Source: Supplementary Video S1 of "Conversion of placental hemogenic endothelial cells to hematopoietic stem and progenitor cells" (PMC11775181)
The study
The authors sort hemogenic endothelial (HE) cells, a specialised type of endothelial cell, from mouse embryos and placentas, and culture them on an engineered vascular niche to test what they can become. The niche is HUVEC-E4: human umbilical vein endothelial cells transduced with the E4ORF1 gene.

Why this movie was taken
It is live imaging of placental HE (pHE) cells in co-culture. The pHE cells (CD44+ CD31+ CD45- Ter119-) were sorted from E11.0 placentas and seeded on HUVEC-E4 in serum-free medium with serum replacement, FGF-2 and SCF, at 37 °C and 5% CO2. Single panel: transmitted light overlaid with green fluorescence (Andor Dragonfly 505). Fetal placental cells carry a green reporter from B6-G/R fathers. The E4ORF1 vector also encodes copGFP, so green alone may not prove a cell is mouse; the file does not label cells. No added RA or blocking antibody is mentioned. Scale bar 125 µm. Frame interval and total duration are not given; many of the 95 frames are repeats (about 24 distinct).

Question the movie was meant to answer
Does the morphology of pHE cells change over time on HUVEC-E4 cells, and if so, how?

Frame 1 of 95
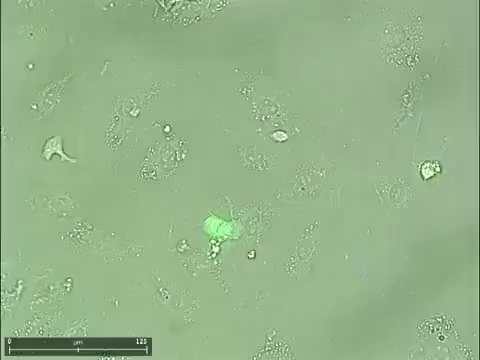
This co-culture recreates the step at which blood arises from vessel wall. Hemogenic endothelial cells begin as adherent endothelium; in known work they switch on RUNX1, which induces GFI1 and GFI1B to silence endothelial and adhesion genes, so that the cells round up and are released as blood (endothelial-to-hematopoietic transition; PMC4993433). Here the sorted placental HE cells, CD31+ but still CD45-, have left their own vessel, and the HUVEC-E4 layer stands in for it. E4ORF1 keeps endothelial cells alive without serum by activating PI3K-Akt signalling (PMC12743444), so they can supply contact and angiocrine signals, while the added SCF and FGF-2 support Kit+ progenitors and endothelium. The movie asks whether pHE cells keep an endothelial shape or change it.

At the start, the feeders are spread so thin that mainly their nuclei and the granules around them give contrast. One strongly reporter-positive body, about 30 µm long, lies against a feeder; it is broad and adherent-looking rather than a small sphere, and its two-lobed outline could be one cell or two touching. The spread feeders show no detectable signal at this display setting, which favours a pHE origin, although a feeder with unusually high copGFP remains possible. Refractile beads beside it may be debris or blebs. A second, weakly reporter-positive cell, already compact at roughly 18 µm and with a bead at its edge, lies apart from the rest. A few other compact, spindle or tailed cells with little signal have uncertain identity. No round blood-like cluster is evident yet.

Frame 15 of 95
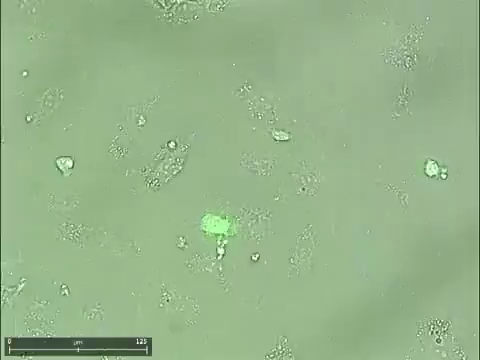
The compact cells are remodelling their cytoskeleton while the feeders largely stay put. The tailed cell pulls in its forked process and becomes a refractile, nearly round body with one short blunt projection, displaced by roughly 15-20 µm toward where the tail pointed. Travelling along the axis of its own process suggests that it gripped with that process and then contracted, with actomyosin probably pulling the body forward as adhesions behind let go. Rounding is what endothelial-to-hematopoietic transition would require, but a crawling cell between steps, a cell preparing to divide or a stressed one can look the same, and its weak signal leaves its origin open.

The strongly reporter-positive body keeps its place against the feeder and its 30 µm length, although its two lobes now merge into one blunt outline. It has therefore neither spread nor detached as a round cell. The refractile beads beneath it remain, lined up more like a short chain, still compatible with blebs or debris.

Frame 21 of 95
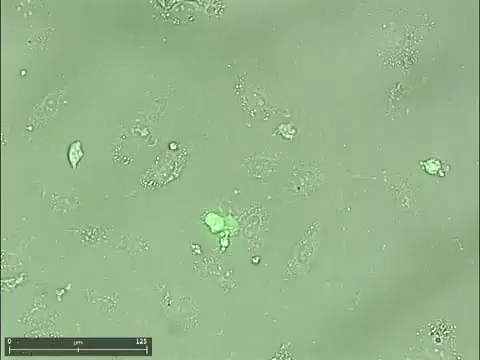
The compact cells are cycling between shapes, which suggests crawling rather than a one-way exit from the wall. The cell that had rounded up is now a pointed spindle about 25 µm long, displaced by some 13 µm. Its rounding was therefore reversible, which weakens endothelial-to-hematopoietic transition, division or dying as explanations for it. Actin-driven protrusion alternating with actomyosin contraction probably accounts for both shapes. A second compact cell does the opposite, going from a smooth spindle to an irregular, knobbly body beside a feeder.

The strongly reporter-positive body now resolves into a bright, smooth, rounded part and a dimmer part against the feeder, which supports two touching cells. A fresh division is less likely, because two lobes were already visible at the start and sisters should share cytoplasmic reporter about equally, although thickness also affects brightness. The rounder part has contracted but not detached. The beads stay attached and seem to carry signal, favouring blebs or cell fragments over unrelated debris, unless this is glare.

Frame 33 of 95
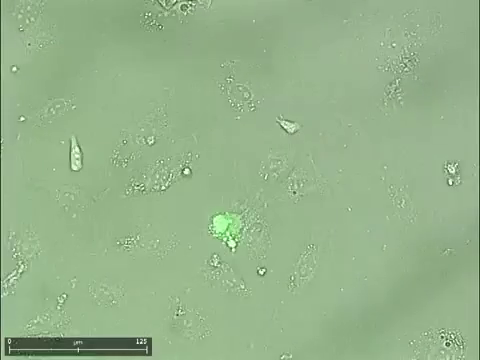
The reporter-positive cells are diverging: one probably dies while the brightest stays attached. The weakly positive, blebbed cell far from the central cluster becomes knobbly while its signal holds up or strengthens, then drops to background within one distinct step and is left as a clump of refractile fragments about 15 µm away. Loss of signal together with fragmentation suggests apoptosis with late membrane rupture, letting cytosolic reporter leak out; gradual bleaching does not fit so abrupt a loss, and a focus shift is less likely because nearby feeders stay sharp. Its origin remains uncertain.

The bright central body first rounds and roughens at its edge, then its bright and dim parts press together into one knobbly mass about 26 µm across, still against its feeder, with the two parts still distinguishable. This could be two cells compacting or one blebbing under actomyosin contraction; no round cell has been released.

The compact cells still look motile. One lengthens to about 32 µm with a tapered and a blunt end, while the knobbly one recovers a smooth wedge shape, so its irregularity was reversible. Feeders also change outline, one briefly extending a thin process.

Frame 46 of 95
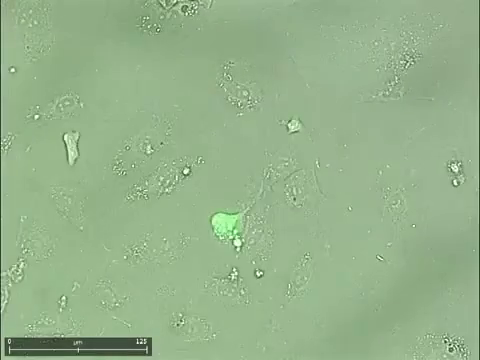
The brightest reporter-positive body reverses its blebbing and pulls itself into a polarised, anchored shape, so its knobbly phase was neither the start of death nor a one-way rounding into a blood cell. Its margin away from the beads is now smooth and concave, drawn to a point that meets a thin strand running toward neighbouring feeders. An inward-curving edge between attachment points usually means actomyosin tension on adhesions; the weakly labelled strand may be its own process or a feeder's. Knobs persist only beside the beads, and the smoother outline makes a single cell somewhat more plausible, though two in contact remain possible.

The elongated compact cell swaps its taper for a broad, forked end while its opposite end narrows, suggesting reversed polarity with little net movement. The wedge-shaped one contracts to a spiky body about 14 µm across, but its spikes suggest remaining adhesion. The fragmented cell stays signal-free and its fragments keep the same arrangement, with no recovery of cell shape, supporting death. One feeder sends out long, thin lateral extensions.

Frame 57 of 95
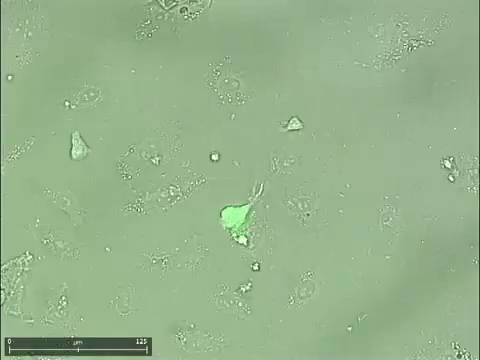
The brightest reporter-positive cell behaves like crawling, adherent endothelium at this stage rather than a cell leaving the layer. That does not rule it out as hemogenic: in known work RUNX1 first raises an adhesion and migration programme in hemogenic endothelium, before GFI1 proteins silence endothelial identity (PMC4993433). Its body moves about 10 µm toward its anchor point and sharpens into a teardrop, while a forked process about 20 µm long becomes distinct at the tip. The strand's continuity with the tip now favours it being the cell's own process, although a feeder contribution remains possible. Probably, actin-driven protrusion makes new adhesions ahead and actomyosin draws the body after them. The opposite side still holds a thin, dimmer foot and the beads, so release there is incomplete.

The elongated compact cell turns knobbly, then pear-shaped, broad now at the end that had been narrow: another polarity switch. The spiky cell smooths into a small wedge with a short tail but stays about 15 µm across, so it reshapes without clearly spreading again. A feeder extends and then withdraws a long, thin process.

One refractile sphere, about 9 µm across, leaves a feeder, but it lacks clear signal and was already round; it may be debris or a loose cell, not evidence of a newly formed blood cell.

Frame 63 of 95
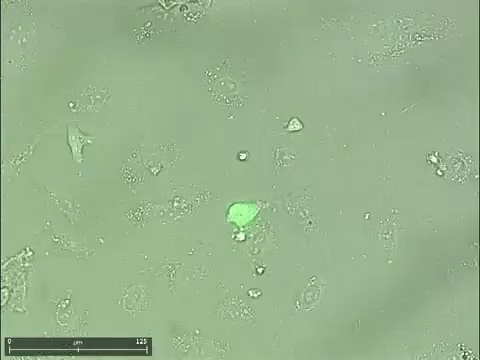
The brightest reporter-positive cell takes in its forked process and becomes more compact, so that protrusion was temporary. Its body shifts about 7 µm toward where the fork had been anchored, while the concave margin bulges outward and the dim foot on the opposite side shrinks to a narrow link with the beads. The fork probably held long enough for actomyosin to draw the body forward before it let go or was absorbed; a short granular remnant still marks that corner. With processes withdrawn at both ends, adhesion has probably weakened and the cell is closer to rounding, as endothelial-to-hematopoietic transition would require. It is still about 29 µm long and pointed, though, and its earlier rounding reversed, so this may be one phase of crawling.

The pear-shaped compact cell spreads into a pronged form about 34 µm long, broad again at its opposite end, while the wedge-shaped cell barely changes. The dead cell's fragments shift about 14 µm as a feeder comes to lie directly against them, so that feeder is probably pushing or carrying them. The unlabelled sphere travels roughly 26 µm without changing shape, favouring a loose cell or debris drifting over active crawling.

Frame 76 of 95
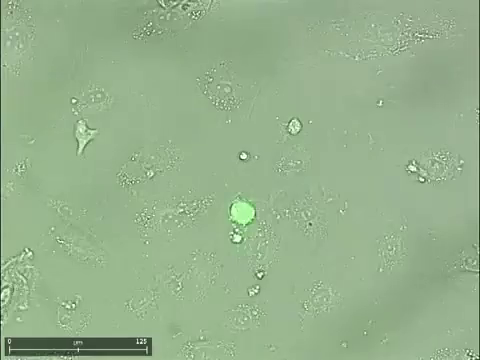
The brightest reporter-positive cell completes the rounding that its loss of adhesions had suggested. Within one distinct step it goes from a pointed, 30 µm body to a nearly smooth sphere about 24 µm across, almost without changing position. Once adhesions let go, cortical actomyosin tension probably pulls the cell into a ball. Retained signal argues against membrane rupture. A short spike and the link to the beads still tether it, so it has rounded but has not visibly left the layer. Endothelial-to-hematopoietic transition fits, but so does mitotic rounding. The sphere is large for a typical blood progenitor, though glare may exaggerate its size, and a feeder origin is not excluded. Re-spreading, division or release would help separate these.

The wedge-shaped compact cell also rounds, into a granular oval about 13 by 16 µm, while the pronged one narrows to a tapered tail. One feeder moves about 17 µm with its refractile fragments, suggesting that they adhere to it. The unlabelled sphere now stays put, perhaps settled.

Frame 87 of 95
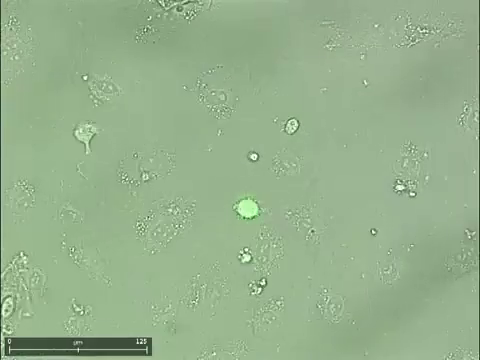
The brightest reporter-positive cell stays rounded, loses its last visible link to the beads and shrinks, so its contact with its surroundings has weakened further. The gap to the beads roughly doubles, to about 43 µm between centres, mostly because the beads move away, perhaps dragged by the adjoining feeder. The beads still carry weak reporter signal well clear of the cell, which other debris nearby lacks, so they are probably blebs or fragments of a reporter-positive cell rather than glare. The cell shifts only about 6 µm and is now a slightly oval body of about 22 by 19 µm, with roughly a third less projected area than the sphere it had formed. Small knobs stud its edge, probably blebs under cortical tension or remnants of withdrawn processes.

Sustained rounding fits endothelial-to-hematopoietic transition better than a crawling phase. Shrinking while knobbly could be the last flattened edge drawing in, but in other cells it is also an early sign of apoptosis (apoptotic volume decrease; PMC3901126), so death deserves equal weight. Mitotic rounding remains possible, without division so far. Retained signal argues against membrane rupture, although the display is too saturated to show partial loss.

The oval compact cell also stays rounded, with a smoother outline. The pronged one fans out and then narrows behind into a tail, typical of a crawling cell. The unlabelled sphere drifts another 9 µm, so it had not settled as I suggested.

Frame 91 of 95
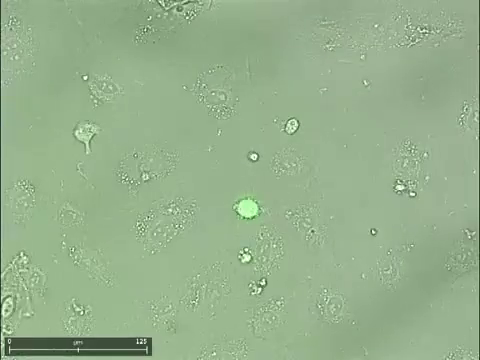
The system shows no biological change here. The brightest reporter-positive cell keeps the same slightly oval, knob-studded outline, position and signal, and the gap to the beads is unchanged. The oval compact cell, the tailed crawling cell and the unlabelled sphere also stay exactly where they were. Because even the motile cell and the drifting sphere are frozen, these frames most likely repeat one time point, so they add no evidence that the rounding is stable. The feeders' granules and faint edges look crisper only because the video image was refreshed; the feeders have not spread or become more granular.

The reading therefore stands where it was: the cell has rounded and loosened its adhesions, as endothelial-to-hematopoietic transition would require, but it has not divided, re-spread, fragmented or visibly left the layer. Mitotic rounding and early apoptosis remain open, as does a feeder origin.

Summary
The HUVEC-E4 layer stands in for vessel wall, supplying contact and angiocrine signals to placental HE cells. In known endothelial-to-hematopoietic transition (EHT), such cells lose endothelial identity and adhesion, round up and leave (PMC4993433). Here the brightest reporter-positive cell, presumably pHE-derived because the spread feeders show no signal, begins broad and two-lobed against a feeder (frame 1). It contracts and becomes knobbly (frames 21-33), then reverses this by polarising into an anchored, concave shape (frame 46). By frame 57 it is a teardrop with a forked process, probably pulled forward by actomyosin. It withdraws the fork by frame 63, is a near-sphere about 24 µm across by frame 76, and by frame 87 has lost its visible link to the neighbouring beads and about a third of its projected area, still rounded. It keeps its signal and neither divides nor visibly leaves the layer. A weaker reporter-positive cell loses signal and fragments by frame 33, probably dying. The compact cells cycle between shapes; one becomes oval from frame 76. The movie holds only about twelve distinct images and the interval is not given, so these times give order, not rates.

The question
Partly answered. Morphology does change: the brightest cell goes from broad and attached (frame 1), through a polarised, crawling-like teardrop (frame 57), to a rounded body with apparently reduced adhesion (frames 76-91). The path is not a steady one-way conversion, because earlier contraction and blebbing reversed by frame 46. The authors caption the movie as EHT, and the sequence fits: RUNX1 is known to raise adhesion and migration genes in hemogenic endothelium before GFI1 proteins silence endothelial identity (PMC4993433). But the movie shows neither blood identity nor release, and roundness alone is weak evidence: Runx1-null HE cells made round by GFI1 proteins formed no blood colonies (PMC4993433). Mitotic rounding remains possible, and shrinkage with a knobbly edge keeps early apoptosis open. Only one bright cell is followed, it might initially have been two cells in contact, and copGFP does not fully exclude a feeder origin. No control without the niche shows whether HUVEC-E4 causes the change.

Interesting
1. Feeders may bind or clear dead-cell remnants. The fragments left by frame 33 lie against a feeder by frame 63 and move with it afterwards (frames 63-91). Adhesion is likely; uptake is a guess. A membrane dye, a pH-sensitive engulfment probe and phosphatidylserine blockade would test it.

2. Adhesion loss may be the deciding step. The brightest cell's contraction reversed while it remained anchored, but its later rounding followed withdrawal of the fork and dim foot and persisted to the end. Confidence is low, from one cell over about twelve time points, and its late shrinkage could instead mean death. Integrin or vinculin imaging, a RUNX1 reporter, live CD45 staining and myosin inhibition would test it, with cell-cycle and caspase reporters to exclude division and death.

3. Compact cells with little signal differ in behaviour: one repeatedly switches polarity, while another becomes oval and stays so (frames 76-91). The difference is clear, its cause unknown; they could be pHE, other placental cells or feeders. Species-specific antibodies and single-cell tracking to a colony assay would separate these.

